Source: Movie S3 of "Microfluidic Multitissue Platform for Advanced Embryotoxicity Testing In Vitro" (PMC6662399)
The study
The authors build a microfluidic chip in which embryoid bodies (EBs, 3D balls of differentiating mouse embryonic stem cells, line ES-D3) can share medium with human liver microtissues, to test whether drugs and their liver metabolites disturb early development. EBs form in hanging drops; on day 5 the chip is flipped so that they settle on a gelatin-coated surface.

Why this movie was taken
To examine how medium flow affects EBs in the standing-drop phase, without liver microtissues. A companion movie shows the static condition; that this file is the flow one is likely but not certain. In the standard protocol, flow in this phase comes from tilting the chip by ±4°. Single-panel bright-field time-lapse of one EB, no fluorescent marker; no drug treatment is mentioned. The printed clock runs from 0 to 116 h. The caption gives 30 min between images, but 114 frames over 116 h suggests about 1 h per frame. Scale bar 200 µm.

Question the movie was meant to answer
How does an EB on the adhesive surface behave over about 5 days under flow, and when do any changes begin?

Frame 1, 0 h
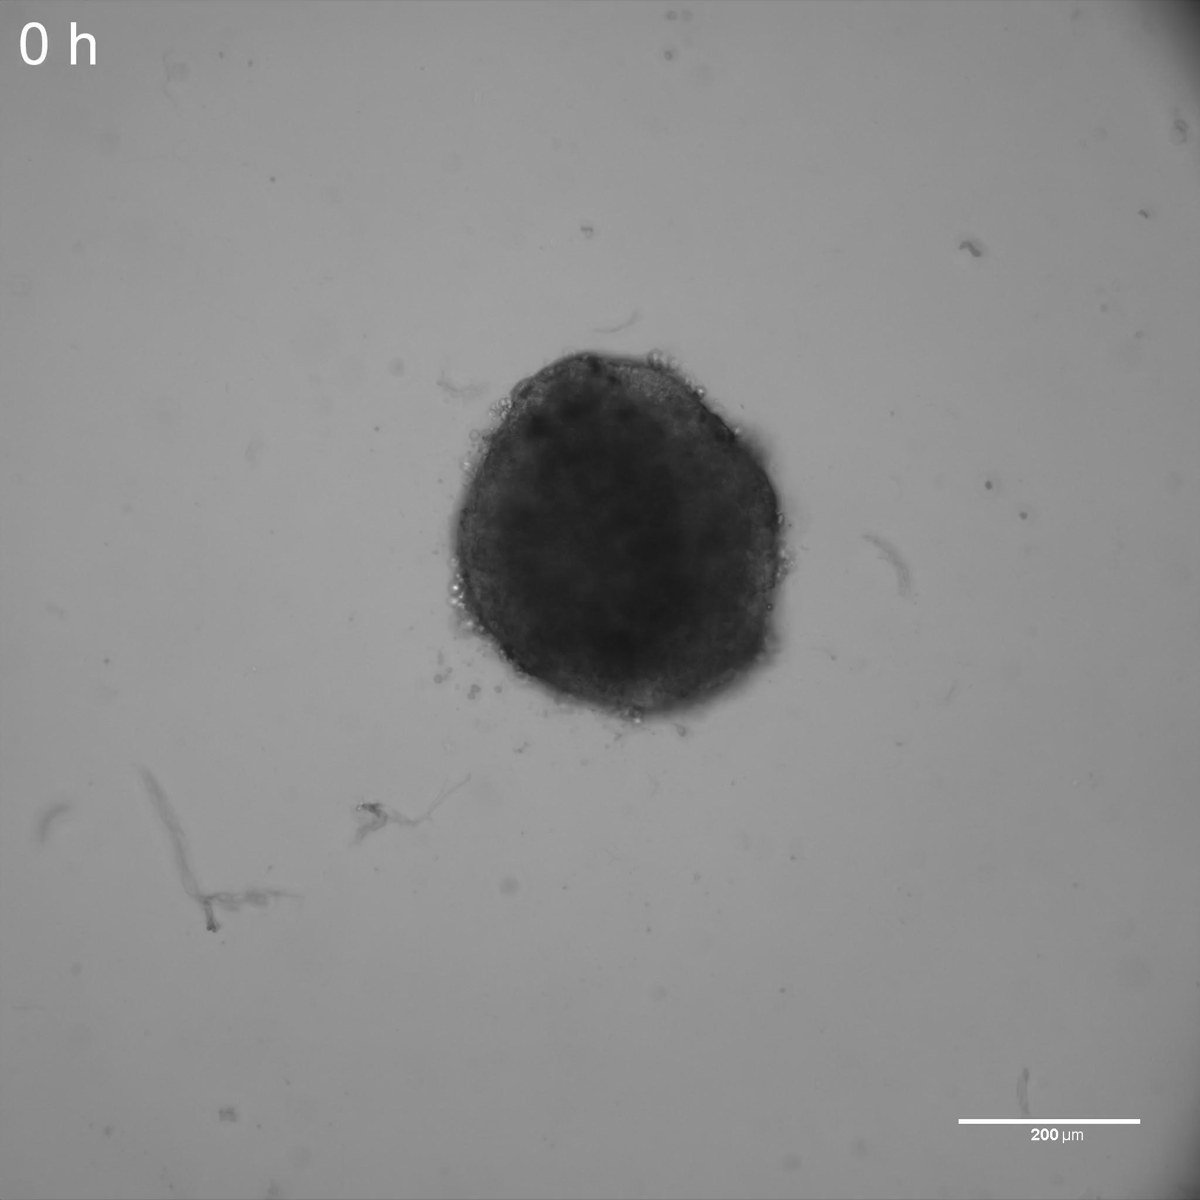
The embryoid body is a ball of probably more than ten thousand mouse embryonic stem cells that, over five days in a hanging drop, have stuck together through cadherin junctions and begun to leave pluripotency. In other EB work, the outer cells form a primitive endoderm epithelium over a basement membrane by this age (PMC7599659), while inner cells start toward epiblast-like and germ-layer fates, including the mesoderm that yields beating heart muscle. None of these fates can be read here without markers.

The chip has just been flipped, offering the EB a gelatin-coated floor. Normally, surface cells, often the primitive endoderm (PMC7599659), would bind it through integrins, probably helped by serum proteins, and crawl outward, turning a sphere held by cell–cell cohesion into a spreading sheet. The movie tests when that shift happens, and whether it proceeds under the gentle flow thought to be applied.

At 0 h cohesion still dominates: the EB is compact, about 360 by 400 µm, with a smooth rim and no cells spreading onto the floor. Its core is dark because many cell layers block the light, so darkness alone does not indicate necrosis. The few small round bodies at its edge are probably shed or dying cells, common around EBs; the loose fibres nearby look like debris rather than outgrowth.

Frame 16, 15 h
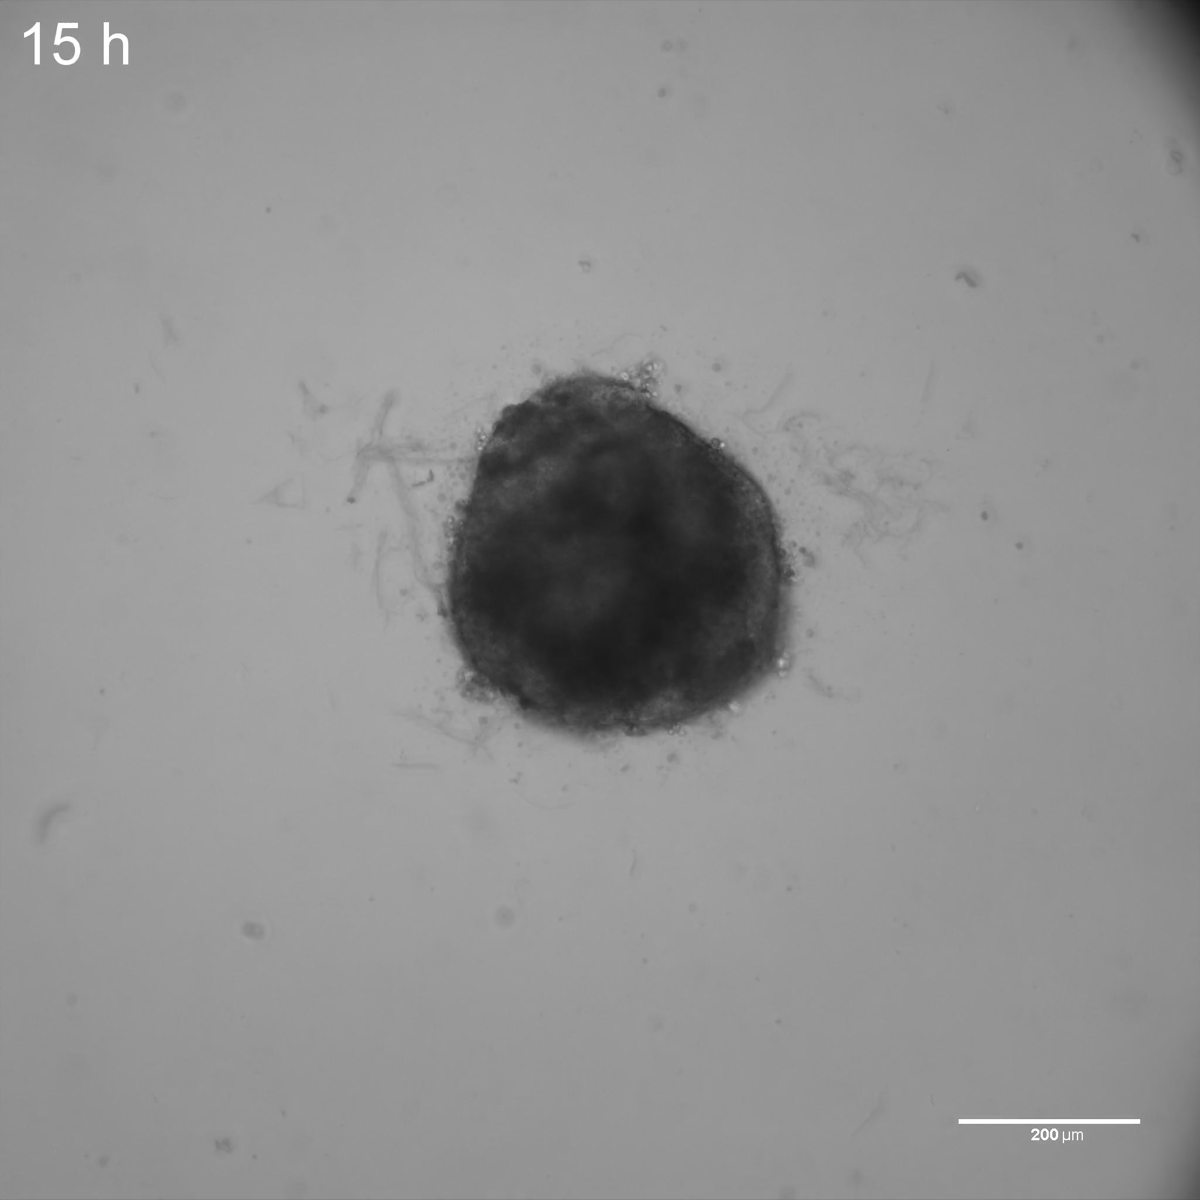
The embryoid body starts out unanchored and only settles toward the end of these 15 h. Relative to fixed floor marks it wanders back and forth, by up to about 75 µm within two hours, and turns by as much as 20° between images until about 12 h. From about 13–14 h its hourly shifts fall to around 10 µm and it nearly stops turning, which fits a first weak hold on the gelatin. It ends close to where it began, so the start and end images alone hide this motion. Rocking medium could push a loose ball this way, but flow itself is not visible.

Cohesion still outweighs spreading: the footprint stays nearly constant and no cells are seen crawling out. The outline narrows at one end by 5 h and then looks rounder and lopsided, partly because the EB is turning.

From about 8 h the uniformly dark core becomes patchy. Cells are probably rearranging into zones of different thickness or packing, and early cavitation, as in other EBs, is possible; however, the internal pattern changes most at 8–10 h while the EB is still loose, so a slight roll contributes.

More small round bodies, probably shed or dying cells, collect around the rim. The loose fibres drift in and gather beside the EB, as debris in moving medium would.

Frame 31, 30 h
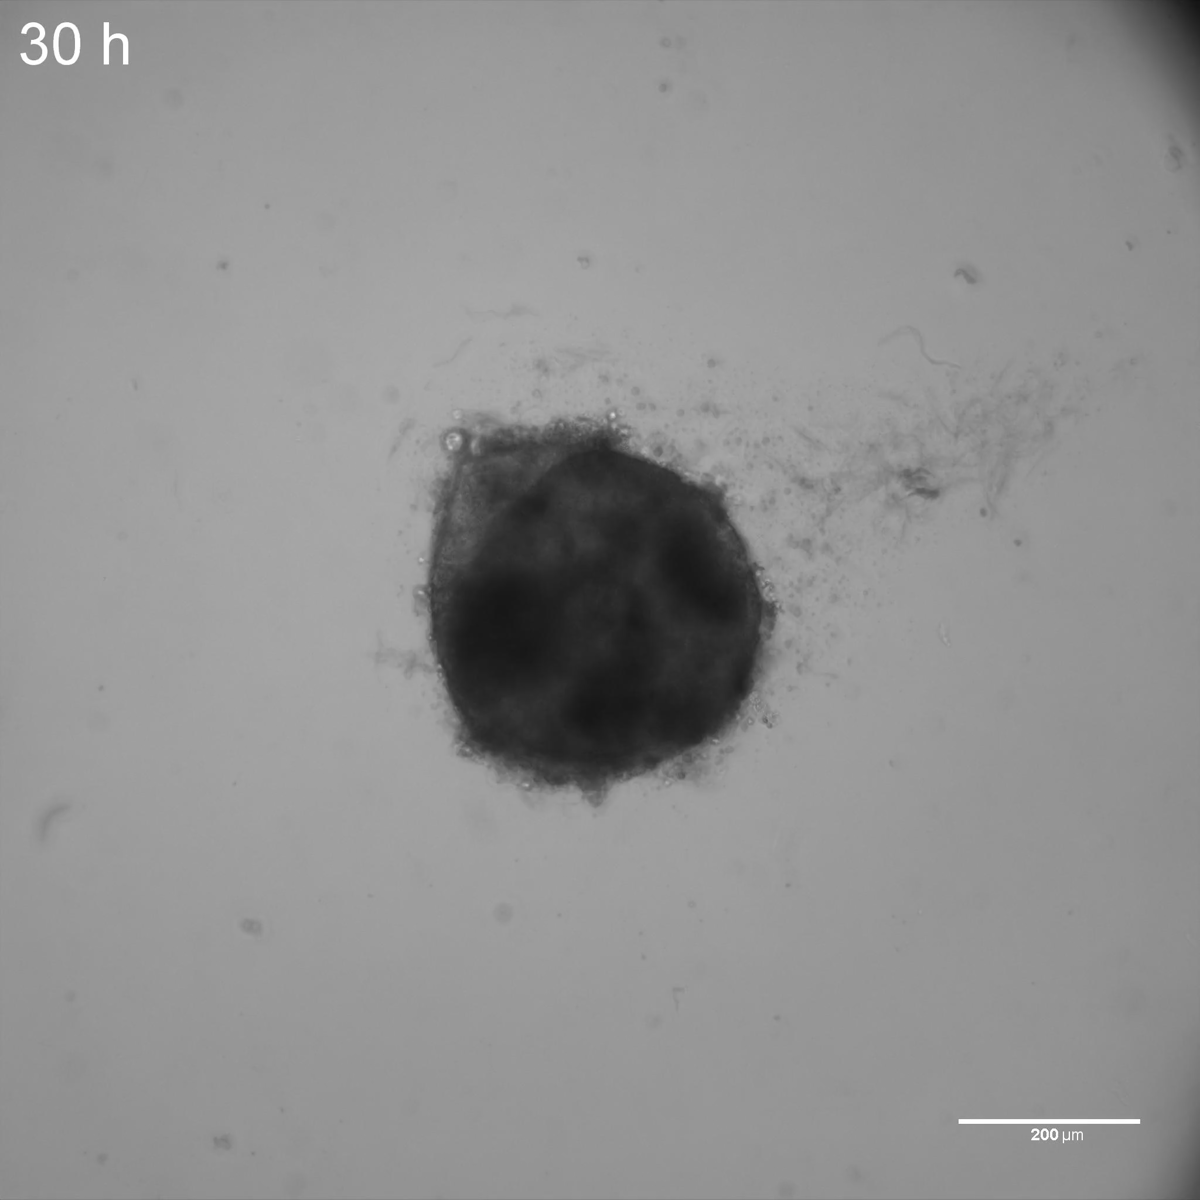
The embryoid body is becoming regionalised while still not visibly spreading. At one shoulder, a paler zone becomes distinct by about 22 h, and by 28–30 h a sharp curved border separates it from the dense mass, with a thin outer layer stretched across the gap. This could be surface epithelium lifting off as fluid collects beneath it, as in cystic EBs whose endoderm-lined cavities resemble yolk sac. A thin flap of cells could look similar; a roll is less likely, because the EB hardly turns in this period.

The dense tissue also resolves into separate dark masses with paler gaps, extending the earlier patchiness. Its overall footprint grows by only about 3%, so any proliferation is not visibly enlarging it.

The EB's motion changes character. After staying near one spot, it drifts in one direction from about 24–25 h, roughly 50 µm by 30 h relative to fixed floor marks, without turning. That suggests it now has some hold on the floor; crawling cells underneath or a biased push could move it.

The fibres pass around it and become lodged on the other side. By 28–30 h fine particles also cover a bounded patch of floor there, so something sticky, perhaps very thin cells, may be trapping them; no cell sheet can be resolved at this focus.

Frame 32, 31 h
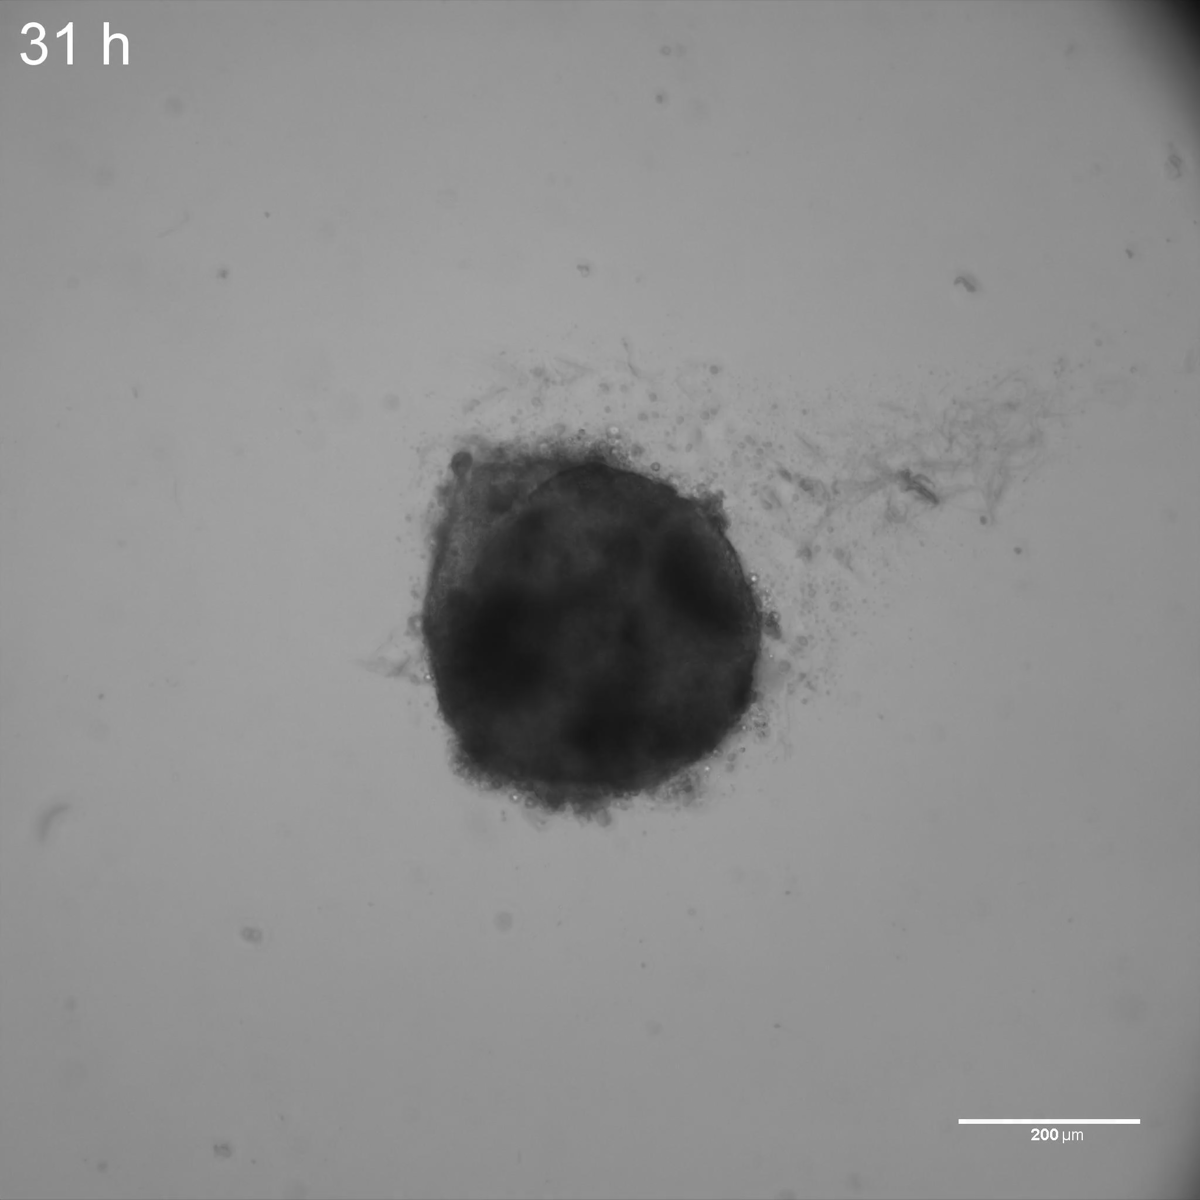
The EB holds its new organisation over this hour: the thin outer layer still spans the paler shoulder, and the dense masses inside keep almost the same arrangement. The focal plane appears to have shifted, since the round body at the shoulder's corner turns from bright to dark, yet the shoulder and its curved border persist. That makes a pure focus effect less likely and favours real tissue structure, either a fluid-filled blister or a thin flap. The shoulder does not visibly enlarge, so any fluid accumulation is slow or paused on this timescale.

The stable internal pattern argues against a roll during this hour. The EB nevertheless moves about 12 µm relative to the floor marks, in the same direction as before, so its slow one-way drift continues. Its ragged lower rim looks slightly fuller, but this could be focus or clinging shed cells. Fine particles still cover the patch of floor beside it, and no continuous cell sheet can be seen advancing onto the gelatin.

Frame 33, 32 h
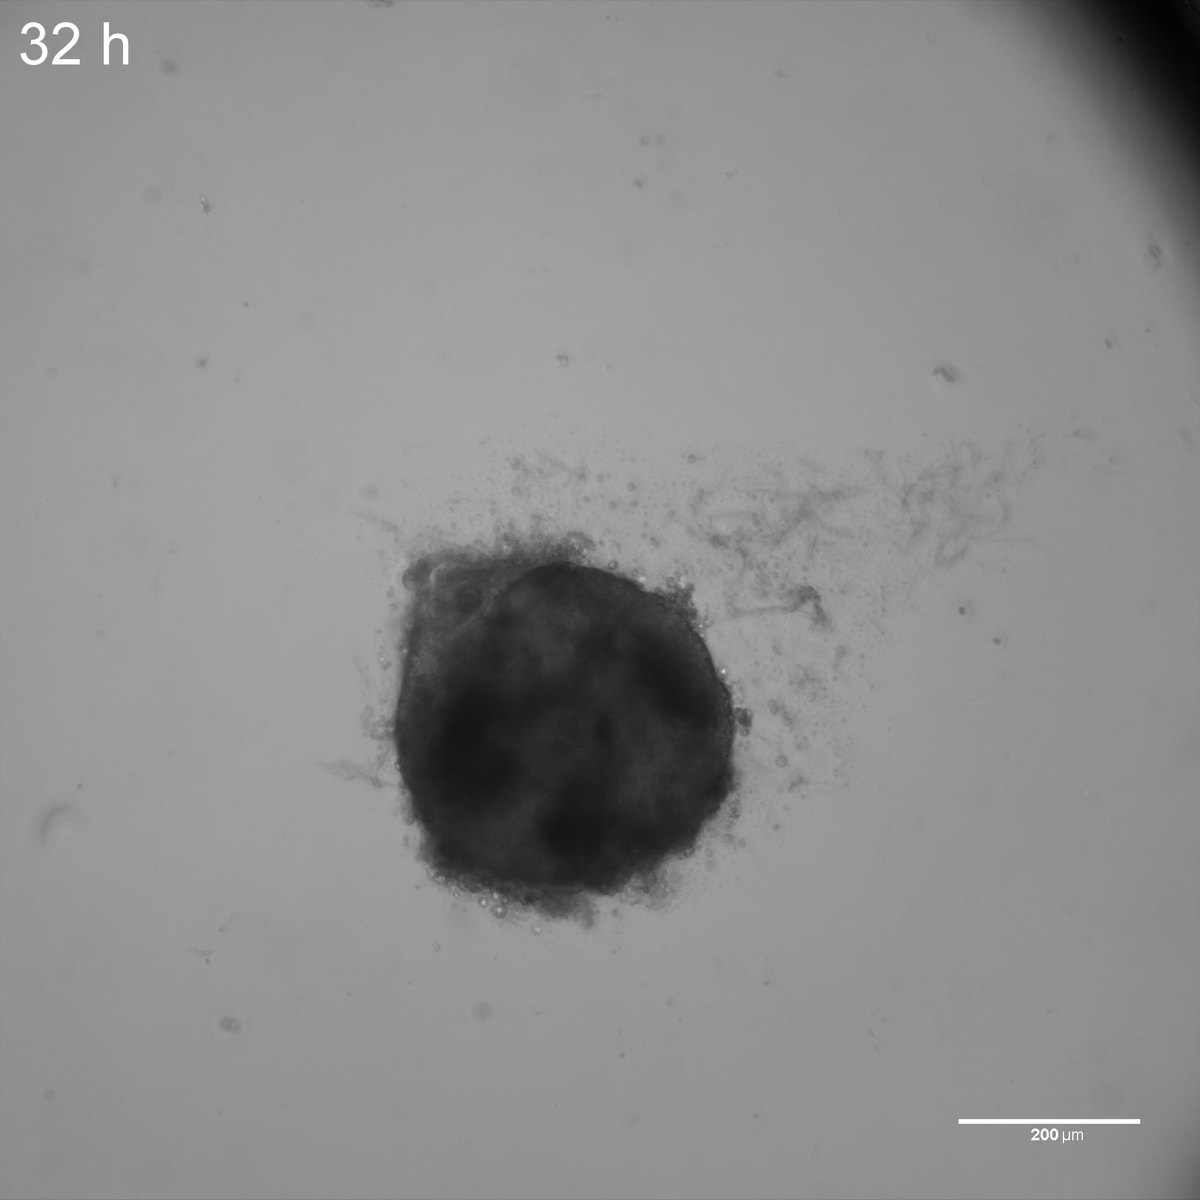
The embryoid body holds its architecture for another hour, with cell–cell cohesion still stronger than spreading. Its dense masses keep their spacing and its main body stays about 370 µm across, so there is no sign of rolling or rapid growth. Nearly all of its apparent travel is shared with marks on the floor, because the whole chamber shifts by about 100 µm; only about 10–15 µm is its own, continuing the slow drift.

The paler shoulder keeps its size, but now shows curved internal edges and a darker lump. This region therefore probably contains cells or folded tissue rather than only clear fluid, which weakens a simple empty-blister reading; a focus change may have sharpened these details, and a partly fluid-filled cavity remains possible.

A loose clump of debris moves roughly 100 µm toward the EB relative to the floor in the same hour that the chamber shifts, so handling or a medium change may have stirred it. The EB barely responds, which fits a body that is now held to the floor. The particle-covered patch beside it has a clear outer margin, and the ragged fringe persists, but no outgrowing cells can be resolved yet.

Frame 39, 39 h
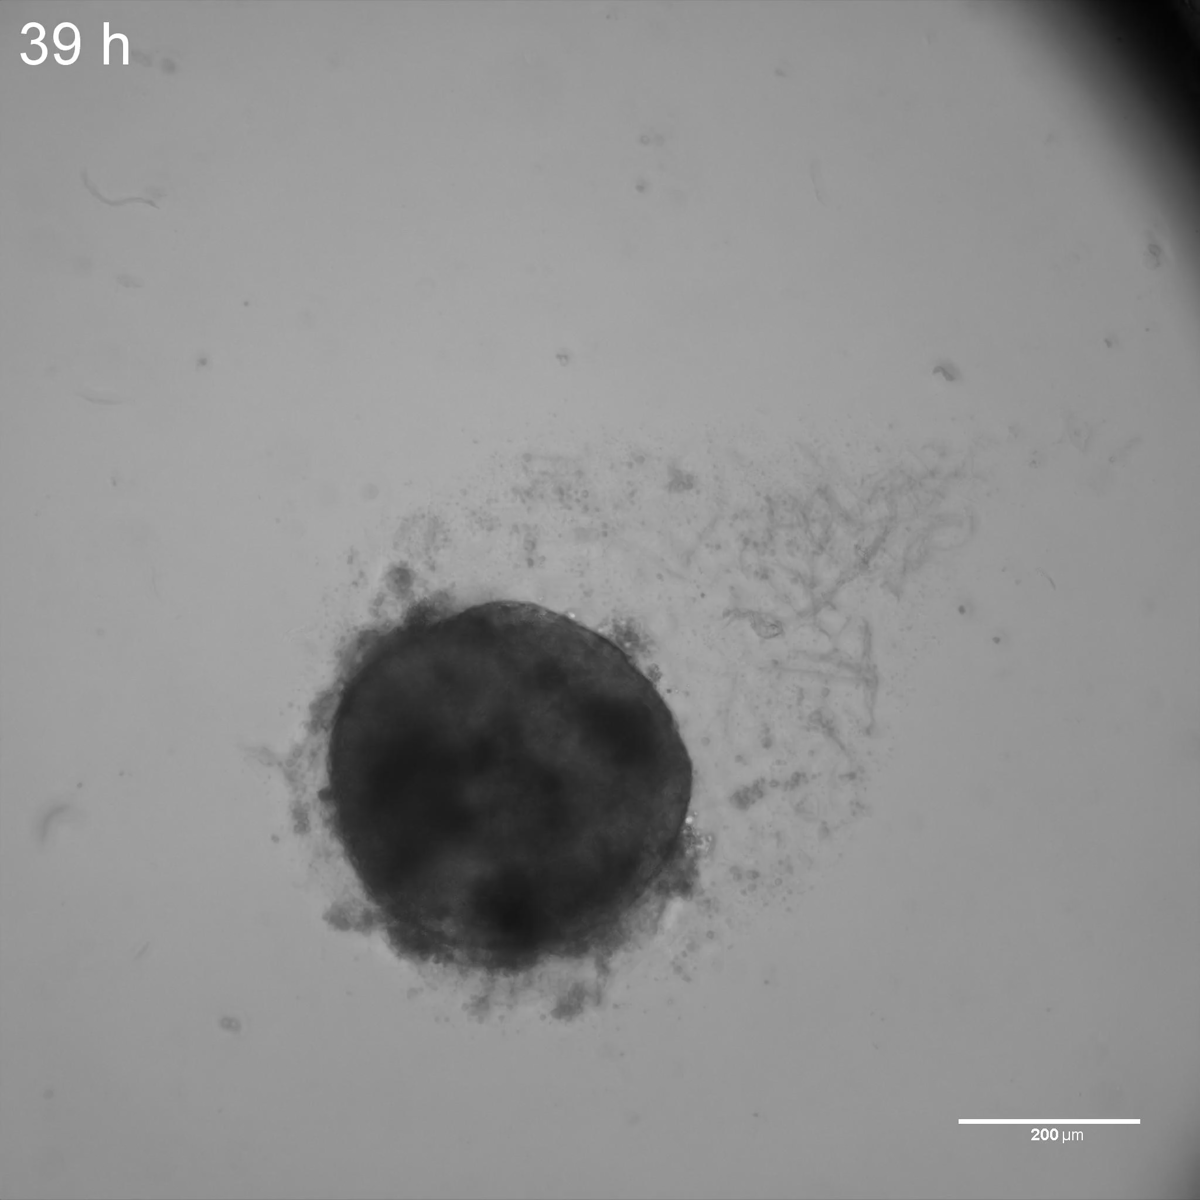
The embryoid body is enlarging and rounding up as its shoulder disappears. Its main body widens from about 370 to 400 µm, probably through proliferation, though fluid uptake or flattening could contribute. The shoulder narrows gradually and is a ragged margin by 39 h. Its outer corner stays almost fixed to the floor while the dense body moves, so it was more likely a loose, perhaps locally attached flap, now partly covered or left behind. A fluid-filled blister is less likely, since an outward or collapsing cyst wall is not seen.

The whole EB travels about 90 µm relative to floor marks, steadily and in one direction, while its dense masses keep their arrangement. It therefore slides rather than rolls. Cells gripping the floor beneath it could pull it along; biased flow or tilt is an alternative, though a symmetrical tilt should produce little net drift.

The particle-strewn patch widens on the side the EB is leaving and its margin now lies about 200 µm or more beyond the rim. Its particles and fibres mostly stay put from hour to hour instead of washing away, so thin cells have probably begun to spread there and are holding debris on their surface. The cells themselves cannot be resolved at this focus. More small clumps, possibly shed cells, also loosen around the rim.

